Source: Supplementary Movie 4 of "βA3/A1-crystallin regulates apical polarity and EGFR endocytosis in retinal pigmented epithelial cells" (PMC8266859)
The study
The authors use mice in which Cryba1, the gene encoding βA3/A1-crystallin, is knocked out specifically in the RPE (Cryba1 cKO), and study the apical surface, EGF receptor signalling and clathrin-mediated endocytosis in RPE flatmounts kept in culture.

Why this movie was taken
It images the region just beneath the apical surface (about the lower 0.5 µm of the cell, apical side against the coverslip) by HiLo (highly inclined laminated sheet) microscopy. The flatmount is from a 2-month-old Cryba1 cKO mouse; a separate movie shows the Cryba1 fl/fl control. Adenoviruses delivered clathrin light chain A with a far-red fluorogen-activated tag, and LifeAct-TagGFP2 for F-actin. After serum starvation the tissue was given EGF (50 ng/mL). Single greyscale panel; white puncta are clathrin-coated vesicles. Stated timing: every 10 ms for 12 s, played at original speed; Methods give 100 ms exposure and the file has 1000 frames, so the exact interval is uncertain. No clock; scale not given.

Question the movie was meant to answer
How do the clathrin-coated vesicles beneath the apical surface look and behave over time in RPE lacking Cryba1?

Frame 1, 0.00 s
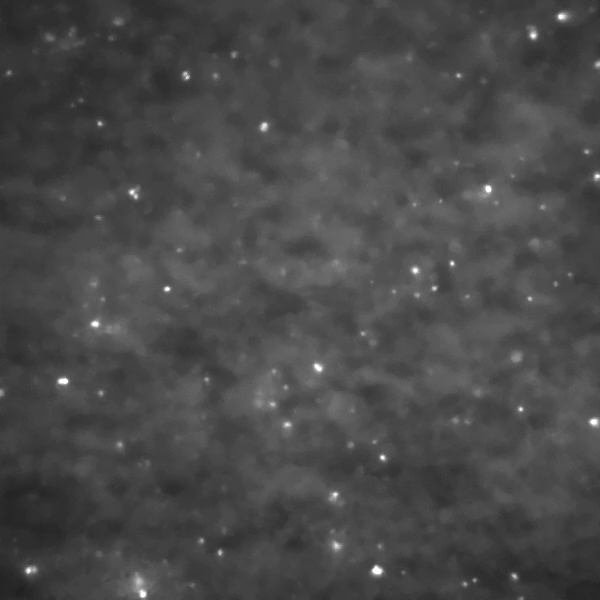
The retinal pigmented epithelium takes up receptors and ligand at its apical surface, which in the eye faces the photoreceptors. In cells generally, adaptors gather activated EGF receptors into patches of membrane, clathrin triskelia assemble a coat that curves into a pit, dynamin cuts it free, and Hsc70 with auxilin strips the coat within seconds so the vesicle can fuse with endosomes. Cortical actin can help bend the membrane and move the vesicle inward, but it also forms a barrier the vesicle must cross. Here the epithelium lacks βA3/A1-crystallin and has been given EGF after starvation, so the movie probes how clathrin carriers behave beneath a mutant apical cortex.

At this moment the tagged light chain marks several dozen separate clathrin structures, thinly and unevenly scattered. Most are compact points, as expected for single coats near or below the resolution limit; their wide brightness range probably mixes differences in clathrin content, depth and tag expression. Some sit as touching pairs or in small hazy clusters, which could be neighbouring coats or clathrin on endosomes. The mottled glow between them is probably unassembled clathrin plus out-of-focus signal, with darker patches where organelles may exclude it. One frame cannot separate attached pits from free vesicles; their motion and lifetime should help.

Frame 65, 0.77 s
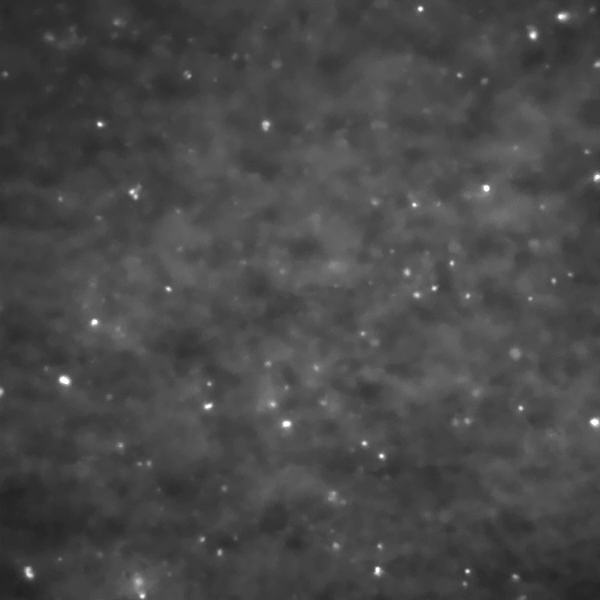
Most of the clathrin carriers stay confined beneath the apical surface, while a few shift slightly or come in and out of view. Many coats hold their positions, as expected for pits anchored to membrane or vesicles caged in cortical actin. One carrier creeps sideways past neighbours that stay put, so the tissue is not simply drifting, and a touching pair near the edge of the field changes its orientation, which suggests two linked or co-confined coats.

The bright central carrier dims, recovers and dims again almost in place. A coat lost to Hsc70 should not return so quickly, so bobbing in depth through the thin illuminated layer, or fluctuating tag fluorescence, is more likely. Below and left of centre, a faint spot creeps a short way before brightening into a prominent coat, so this carrier was already there and probably rose into the best-lit depth; another, at the upper edge, appears where nothing showed. If the true interval is 100 ms, this stretch lasts about six seconds, and some real assembly or uncoating becomes possible. No carrier makes a long directed run.

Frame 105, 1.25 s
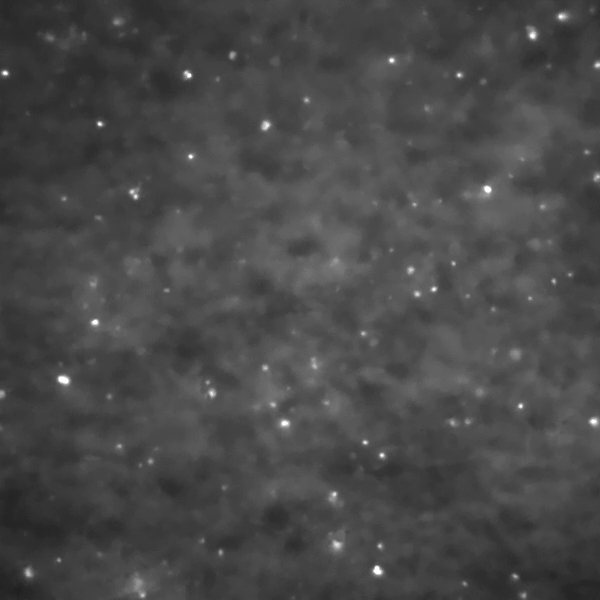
Individual carriers keep exploring small volumes beneath the apical surface, and the population barely rearranges. The clearest mover is a coat in the lower left of centre: it creeps a short way toward a fainter, stationary coat, nearly vanishes midway, then regains brightness farther along the same path. Continuous displacement through the dimming argues for one carrier dipping through the lit layer, not one coat lost and another built. A free vesicle or clathrin-bearing endosome fits better than a pit fixed in the membrane, though what moves it, diffusion, actin or a motor, is not shown.

Other coats change in place. One in the upper left brightens unevenly from a faint spot, while another near the upper edge appears abruptly; one at that edge flickers and is gone by the end. Growth could explain the first if this interval is really about four seconds, but depth entry suits the abrupt one. Most bright neighbours stay put, consistent with tethering or caging.

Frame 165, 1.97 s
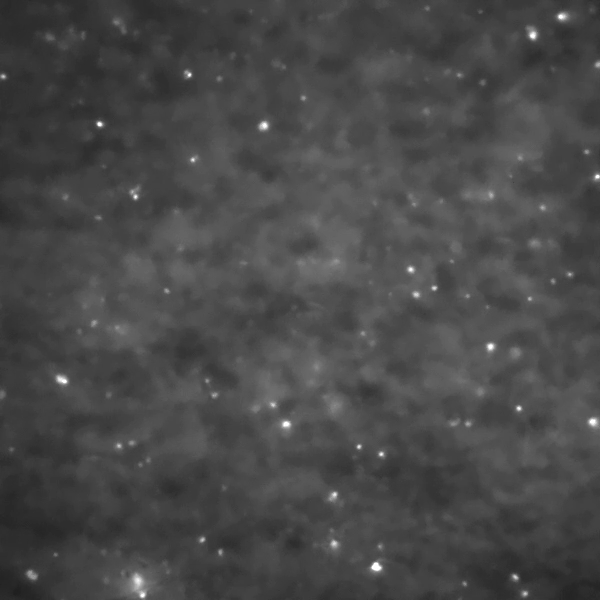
Clathrin carriers keep passing in and out of the thin illuminated layer, while the population's overall layout beneath the apical surface persists. In the pair left of centre, the brighter coat almost vanishes, flares more strongly than before slightly displaced, then fades, while its weaker partner changes much less. Local depth movement explains this better than repeated disassembly and rebuilding, and the partner's steadiness argues against a shift in focus.

Other losses last longer. A coat just below centre fades progressively and stays gone, and the bright carrier at upper right dims to a small weak remnant. Both could be uncoating or leaving in depth; if this interval is really about six seconds, uncoating becomes more plausible. Conversely, a faint structure right of and below centre brightens unevenly into a prominent coat, probably by rising into the layer, though clathrin addition is possible. Sideways movement remains short: one coat creeps away from a nearly stationary neighbour, consistent with loose confinement.

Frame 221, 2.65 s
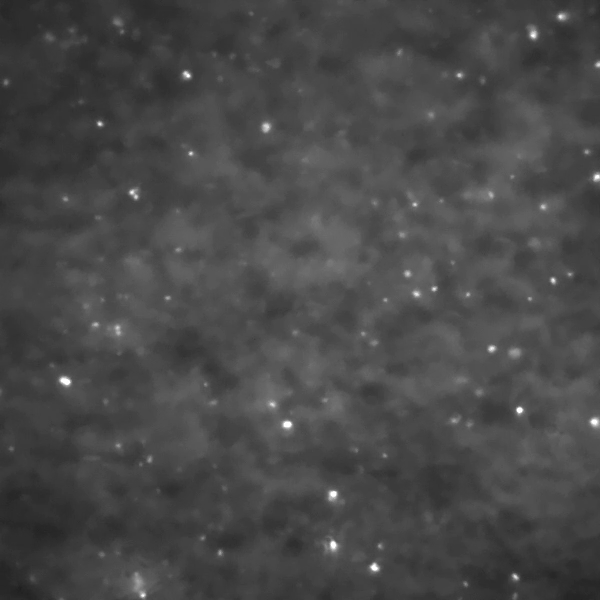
Most clathrin carriers remain confined beneath the apical surface, but one site below and left of centre changes quickly. A weak coat there dims, then a much brighter, elongated structure appears slightly to one side, turns diffuse, and contracts to a point before fading to a faint spot near the starting place. Its faint neighbour stays put, so focus did not shift. The elongated stage suggests two coats briefly side by side, or a clathrin-bearing endosome turning or dipping through the lit layer; a single pit growing steadily would not do this.

Toward the lower left edge, a large clathrin cluster weakens and a nearby coat fades away gradually, while the compact coat beside the cluster persists. Uncoating or retreat in depth remain equally possible. Two structures below centre flicker but end brighter, so signal is not being lost everywhere. Sideways shifts are short creeps, with no long directed run, still consistent with tethering or caging.

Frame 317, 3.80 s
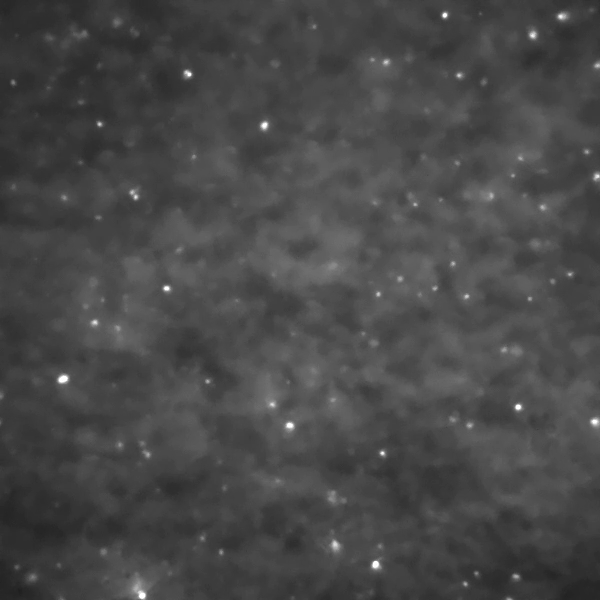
Clathrin carriers keep wandering within small volumes, and a recurrence now helps identify the process. The site below and left of centre that pulsed earlier brightens again, briefly as a close pair, then returns to a faint spot. Repetition favours a persistent structure, perhaps a clathrin-bearing endosome or two tethered coats, dipping through the lit layer over one pit completing its life cycle.

At the upper edge, a coat rises from almost nothing to become one of the brightest in the field within the first quarter of the interval, too fast for ordinary pit growth unless each frame really lasts 100 ms, then creeps back and forth as it stays. A weaker coat nearby moves out and returns, then ends as two spots; both suit confined diffusion or a jostling actin cortex better than steady motor transport. Right of centre, a coat brightens, drops to about a third, returns for a sustained period and dims again; a neighbour brightens during its first dip, so focus drift is not responsible. A second neighbour flickers and ends weak, and a compact coat farther right fades away within the first half. Uncoating is possible there, especially if this interval really lasts nearly ten seconds, but so is retreat in depth. Most bright carriers still hold their places.

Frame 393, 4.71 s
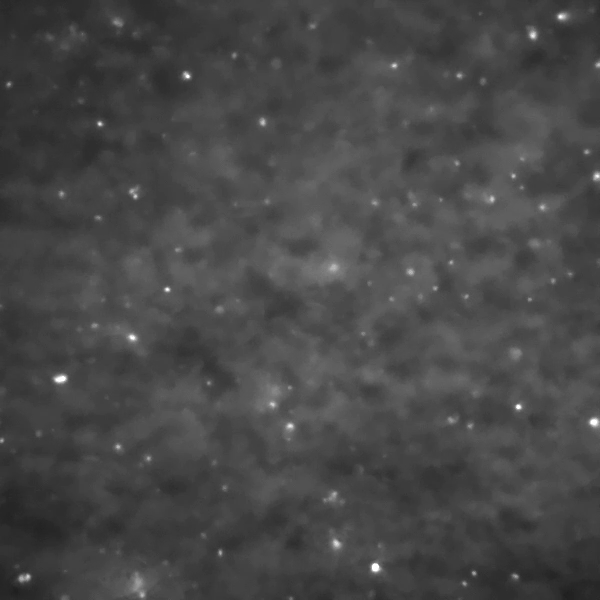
Clathrin carriers still turn over within the illuminated layer without travelling far, and dimming here takes different forms. Right of centre, a faint coat brightens quickly, peaks, then settles at an intermediate level after a short sideways shift. It never disappears, so brief approach to the best-lit depth explains it better than assembly followed by uncoating. By contrast, the compact coat below and right of centre weakens progressively and is gone by the end. That fits uncoating, especially if this interval really lasts nearly eight seconds, but also a steady retreat in depth. The bright coat at the upper edge does something between: it dims and recovers several times, then vanishes quickly, so its loss may be one more dip.

At the centre, a hazy patch slowly gains a brighter core. Its breadth suggests a clathrin-bearing endosome or several coats coming into the layer, not a single pit. On the left, one coat dims to about half before a neighbour brightens; a weak spot already lay near the second, so two carriers are likelier than one jumping between sites. At the lower edge, a cluster's bright coat fades while its haze remains, so the surrounding compartment probably persists.

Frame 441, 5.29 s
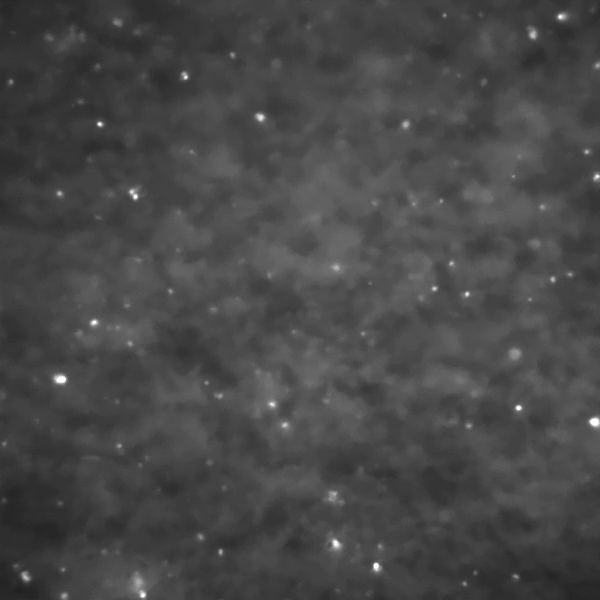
Clathrin carriers keep turning over within the lit layer without rearranging, and two neighbours left of centre now show pulsing and steady gain side by side. The brighter one collapses, flares again almost in place, then drops to a faint spot, while its partner strengthens in steps and stays bright. Opposite changes so close together rule out a shared focus shift. Repeated recovery suggests the first is bobbing in depth; the second could be adding clathrin, especially if this interval really lasts nearly five seconds, or settling at a better-lit depth.

Right of centre, several coats fade, including a compact one that does not return, while two others just below brighten or hold. Uncoating and retreat remain possible for each. Nearby, a coat appears abruptly, shifts slightly and is gone within about a third of a second, or three seconds at 100 ms per frame, so a carrier passing through the layer is likelier than a pit's whole life. Farther up, one coat vanishes early and another brightens late, but that second site already held a weak spot, so one carrier travelling between them is unlikely. Again, no long directed run appears.

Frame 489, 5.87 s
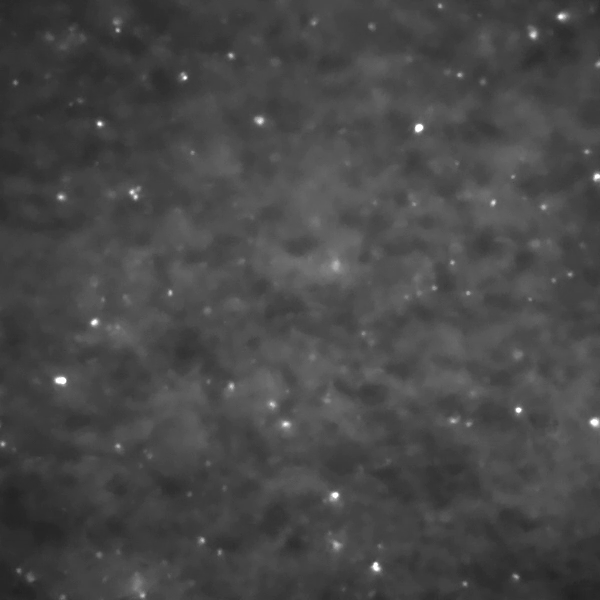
Clathrin carriers still turn over mainly through local excursions, and one comes back unusually strongly. The coat above and right of centre fades almost to nothing, then a much brighter coat appears abruptly a short distance away and creeps onward. One carrier dipping and resurfacing fits; a second arriving beside it cannot be excluded. Below centre, a close pair appears, trades brightness between its members and is gone by the end. Even at 100 ms per frame that visit lasts only about four seconds, short for a coated pit, which in other cells typically persists for tens of seconds, so passing carriers are likelier.

Farther right, a faint coat instead strengthens in place and stays, compatible with clathrin addition or settling into the lit layer. Toward the lower edge, a hazy cluster gains a compact bright core while the coat just below it fades to haze, again opposite changes that a shared focus shift would not produce. Most bright carriers hold their places, still suggesting tethering or caging.

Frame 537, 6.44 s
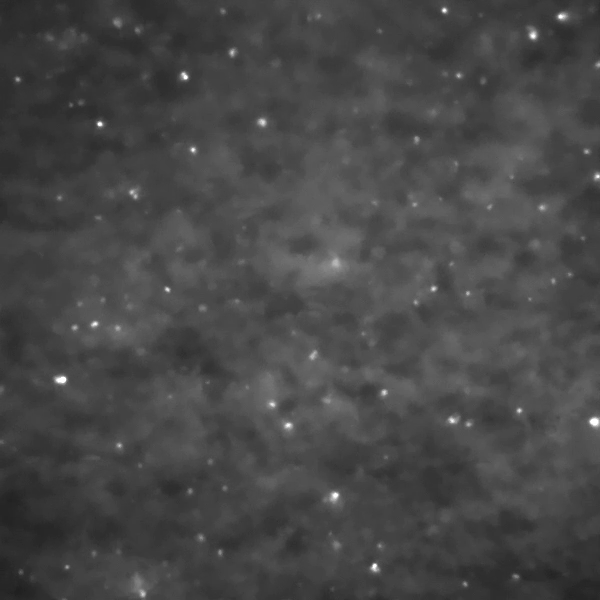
Clathrin carriers keep making short excursions through the illuminated layer, and one path can now be followed before it fades. The strong coat above and right of centre, which resurfaced earlier, creeps about two of its own widths away from the upper edge, dimming and recovering on the way, then ends as a weaker spot. Continuous motion through repeated recovery supports one mobile carrier bobbing in depth; its final dimming could be another dip or the start of uncoating. Left of and below centre, a coat weakens, flares slightly to one side and vanishes, which also fits a dip better than steady assembly.

The hazy patch at the centre loses its bright core and regains it in place, so that compartment persists. Below it, a diffuse spot sharpens into an elongated structure, perhaps two coats or a small endosome. Nearby, a faint spot emerges from nothing, jumps to a bright coat, briefly splits into two weak spots and flares again. Such flicker suits entry into the lit layer by one or two mobile carriers better than the steady gain of an assembling pit. Most others stay confined.

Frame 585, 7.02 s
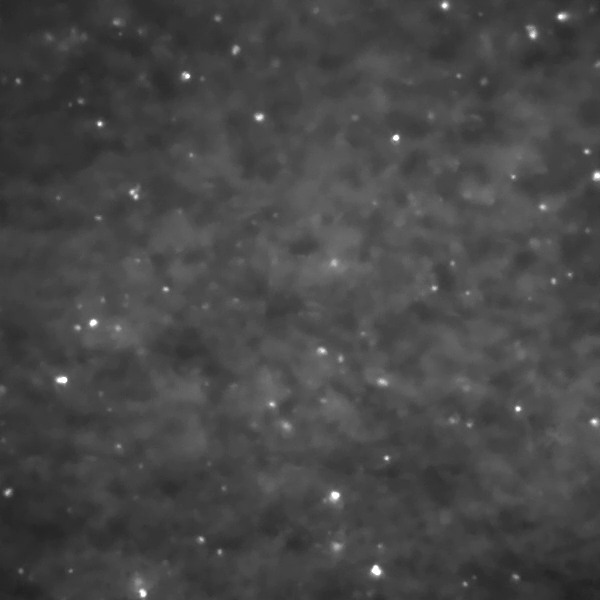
The mobile clathrin carrier above and right of centre resurfaces and continues along its earlier path, so its last fade was a dip in depth, not uncoating. It brightens again almost at once, dims midway, recovers, and slows after covering a few of its own widths. Such net travel implies looser confinement than its anchored neighbours have; a free vesicle or clathrin-bearing endosome fits, but one slowing excursion cannot tell diffusion from a motor.

Below centre, the elongated structure brightens, rounds up, fades, then gives way to two separate spots. Two coats that were briefly adjacent explain this well, although a dividing endosome or a second carrier entering the layer is also possible. Nearby, one compact coat softens into haze, and farther right a coat beside a weaker neighbour fades and stays dim. Both could be uncoating or retreat, while the bright coats near the lower edge strengthen, arguing against a general focus or signal loss.

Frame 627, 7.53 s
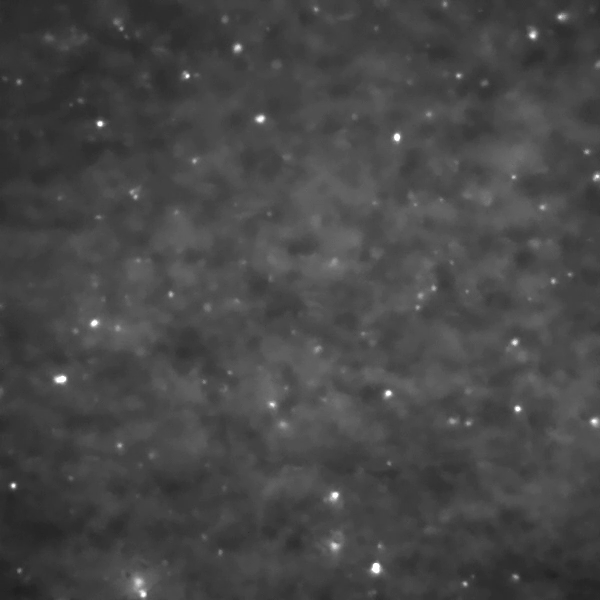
The clathrin carriers again show different degrees of freedom. Below and right of centre, a faint elongated structure flares, then creeps steadily deeper into the lower part of the field while tightening into a compact spot. Rising into the lit layer fits that rapid gain, and the elongated stage suggests two adjacent coats or a small clathrin-bearing endosome turning. The carrier above and right of centre dims and then flares but barely travels, so its earlier excursion has given way to tighter confinement.

Beside a steady coat right of centre, two weak spots appear, briefly overlap, and draw apart into a short row. Two independently mobile carriers explain this well; a dividing endosome is possible, but a separation this small cannot establish it. Farther right, a hazy spot strengthens unevenly into a compact coat, through depth entry or, if this interval is really about four seconds, perhaps clathrin addition. Meanwhile the pair just below centre fades, the weaker member first, so uncoating or retreat remains open.

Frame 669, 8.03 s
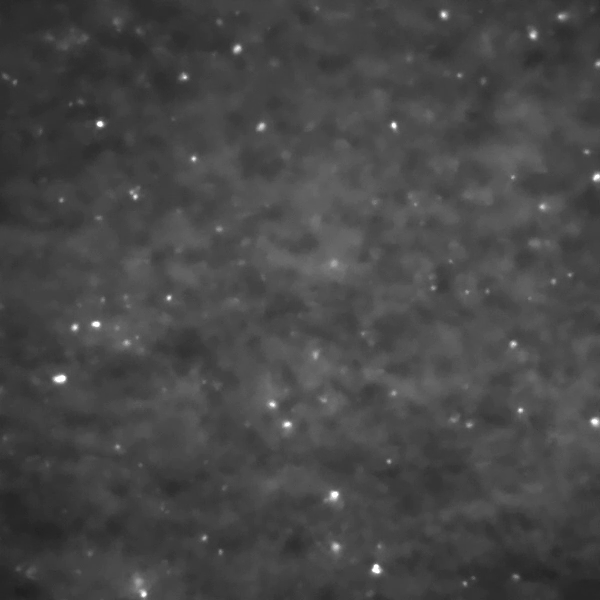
The mobile clathrin carrier above and right of centre starts travelling again, so the tighter confinement inferred earlier was only a pause. It creeps toward the upper edge, steps back partway through, moves outward again and dims sharply at the end. A reversal within a short path fits loose confinement or a jostling actin cortex better than steady motor transport, and the final dimming may be another dip in depth. Another coat, at the upper edge, slides a short way into the field as it brightens.

The two weak spots that had separated in a row right of centre fade within moments, while the steady coat beside them persists; passing carriers remain the simplest reading. Two losses elsewhere differ in pace: the coat at the lower left edge vanishes quickly, whereas one below and right of centre stays bright, then declines to a faint trace. Either could be uncoating or retreat. Meanwhile a hazy spot below centre sharpens into a compact coat, and a weak neighbour in the left pair strengthens, so the layer gains signal as well as losing it.

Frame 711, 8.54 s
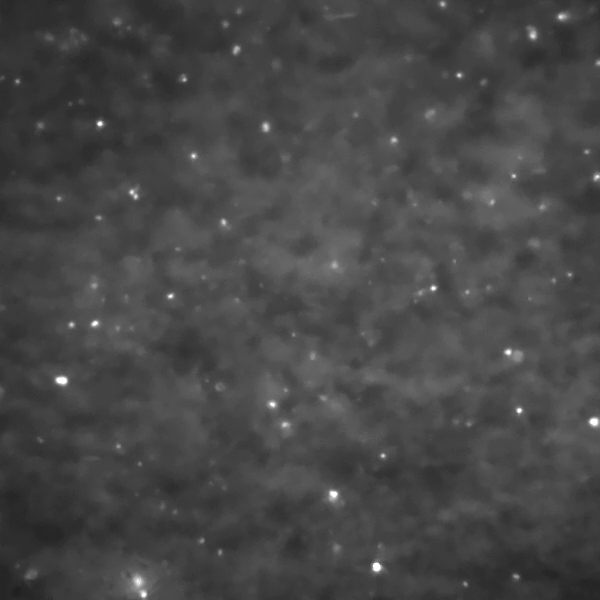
A small group of clathrin carriers right of centre reassembles its row beside the steady coat, so the earlier "passing carriers" reading now looks too simple: a persistent local site, such as a clathrin-bearing endosome or tethered vesicles, fits better. Two weak spots emerge next to the steady coat; the outer one creeps toward it, both then fade, and the steady coat ends brighter. The inward creep shows local mobility, but the last brightening could mean overlap, clathrin gain or a better-lit depth, not necessarily fusion.

The bright coat above and right of centre, probably the mobile carrier followed before, dims sharply and moves away from the upper edge, partly recovering. This further reversal again favours loose confinement. Farther right, a coat shifts by about two of its widths and comes to rest against a broad, hazy body. That body has been seen at this spot since the start and had only become weak, so it is a standing structure, perhaps an endosome or an out-of-focus cluster, not a new arrival. The hazy compartment at the lower edge regains a strong core while a coat below centre fades, so gain and loss remain local.

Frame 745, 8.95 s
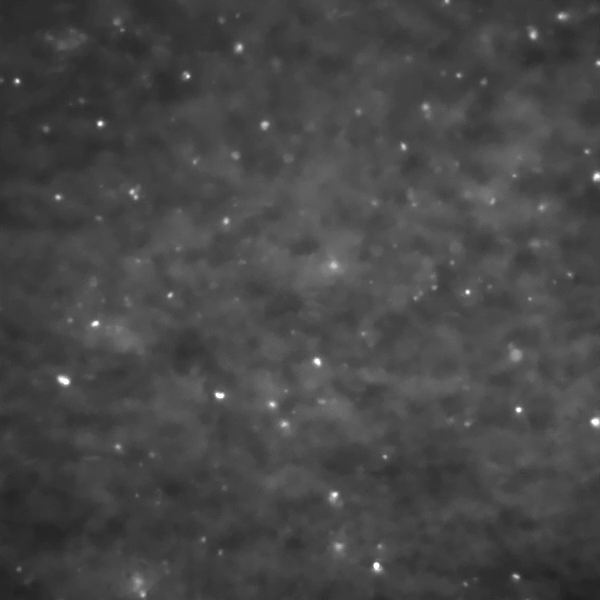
Clathrin carriers rise into and leave the lit layer at separate sites. Below and left of centre, a dim, hazy ring becomes a crescent, then tightens into a bright, slightly elongated body that persists. Ring to compact spot is what a bright carrier looks like when coming into focus, so this is probably a vesicle, coat pair or small endosome moving toward the best-imaged depth, not a pit assembling. A hazy spot just below centre brightens more gradually and creeps slightly; clathrin addition remains possible there if this interval really lasts about 3.5 seconds.

The "steady" coat right of centre now fades to a trace while its weak neighbours linger and a coat farther along brightens. It is therefore less stable than I described; uncoating or retreat are both possible. Farther right, the coat beside the broad body dims in steps, shifts slightly away and persists as a weak flickering spot while the broad body stays, so these are separable structures. The mobile carrier above dims, recovers and continues away from the upper edge, still covering only a short path.

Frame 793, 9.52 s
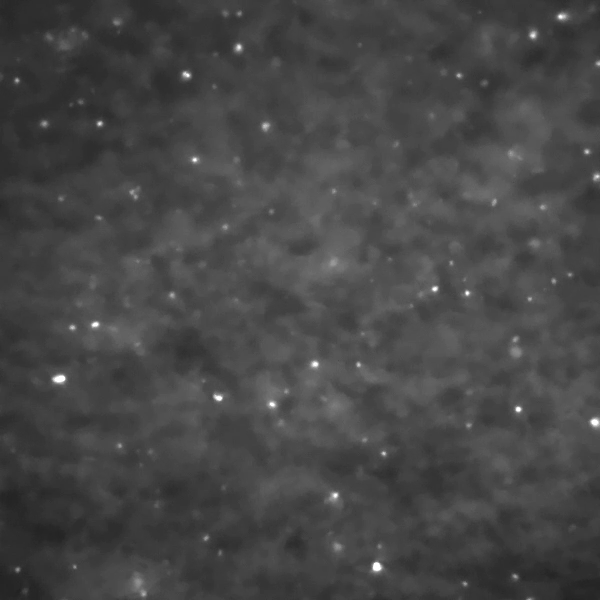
Clathrin carriers that seemed lost now reappear at their old sites, so several earlier fades were probably dips out of the lit layer. Right of centre, the site I described as fading to a trace brightens again almost in place and stays bright, making uncoating the weaker reading there.

Below centre, a compact coat dims abruptly, stays faint, then recovers strongly. While it is faint, a spot appears several coat widths to its right, brightens, weakens as the first returns, and partly recovers. These opposed changes rule out a shared focus shift, and both end visible together, so they are two carriers, not one hopping between sites. The mobile carrier above and right of centre flares, then collapses almost immediately; a faint spot reappears slightly to one side, perhaps the same carrier deeper down.

The coat farther below centre instead fades and stays weak. Uncoating remains possible there, especially if this interval really lasts nearly five seconds. The bright elongated body toward the left persists but turns: its long axis swings steeply and back while the body shifts by about one coat width. That suits a tethered endosome or a pair of linked coats better than a single round coat. No carrier makes a long directed run.

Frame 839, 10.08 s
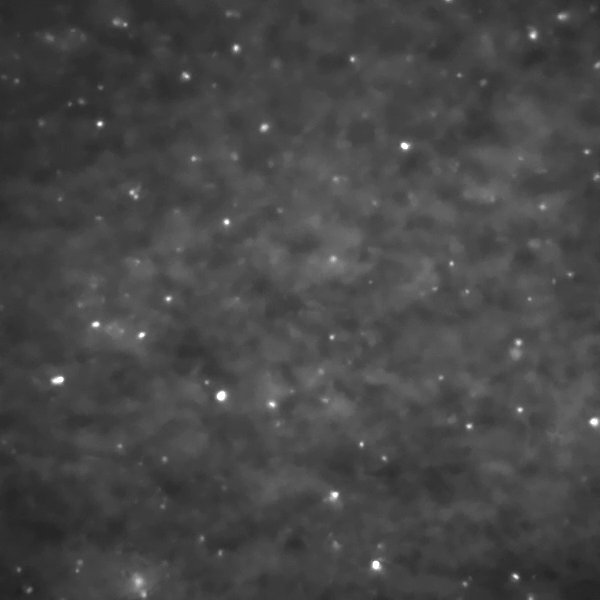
The mobile clathrin carrier above and right of centre resurfaces, supporting the earlier reading that the faint spot was the same carrier deeper down. It returns weakly, almost vanishes, then creeps a short way as it strengthens and finally flares. Left of centre, another coat flares, dims and recovers almost in place. Both fit bobbing in depth better than repeated uncoating and rebuilding.

The recoveries I described last time did not last. Below centre, the weaker of the two coats disappears first, then its bright neighbour shifts slightly and fades over several steps. Right of centre, both bright coats also weaken, to about half, without disappearing. Given its history, that site has probably dipped again; for the coats below centre, uncoating remains possible if this interval really lasts nearly five seconds.

Meanwhile the elongated body at lower left rounds up and brightens, as a turning small endosome or two overlapping coats would. Beside the left pair, a weak spot brightens quickly, falls to about a third and brightens again more strongly, creeping slightly, while the pair's fainter member fades away. Dipping through the lit layer explains that recovery better than clathrin addition.

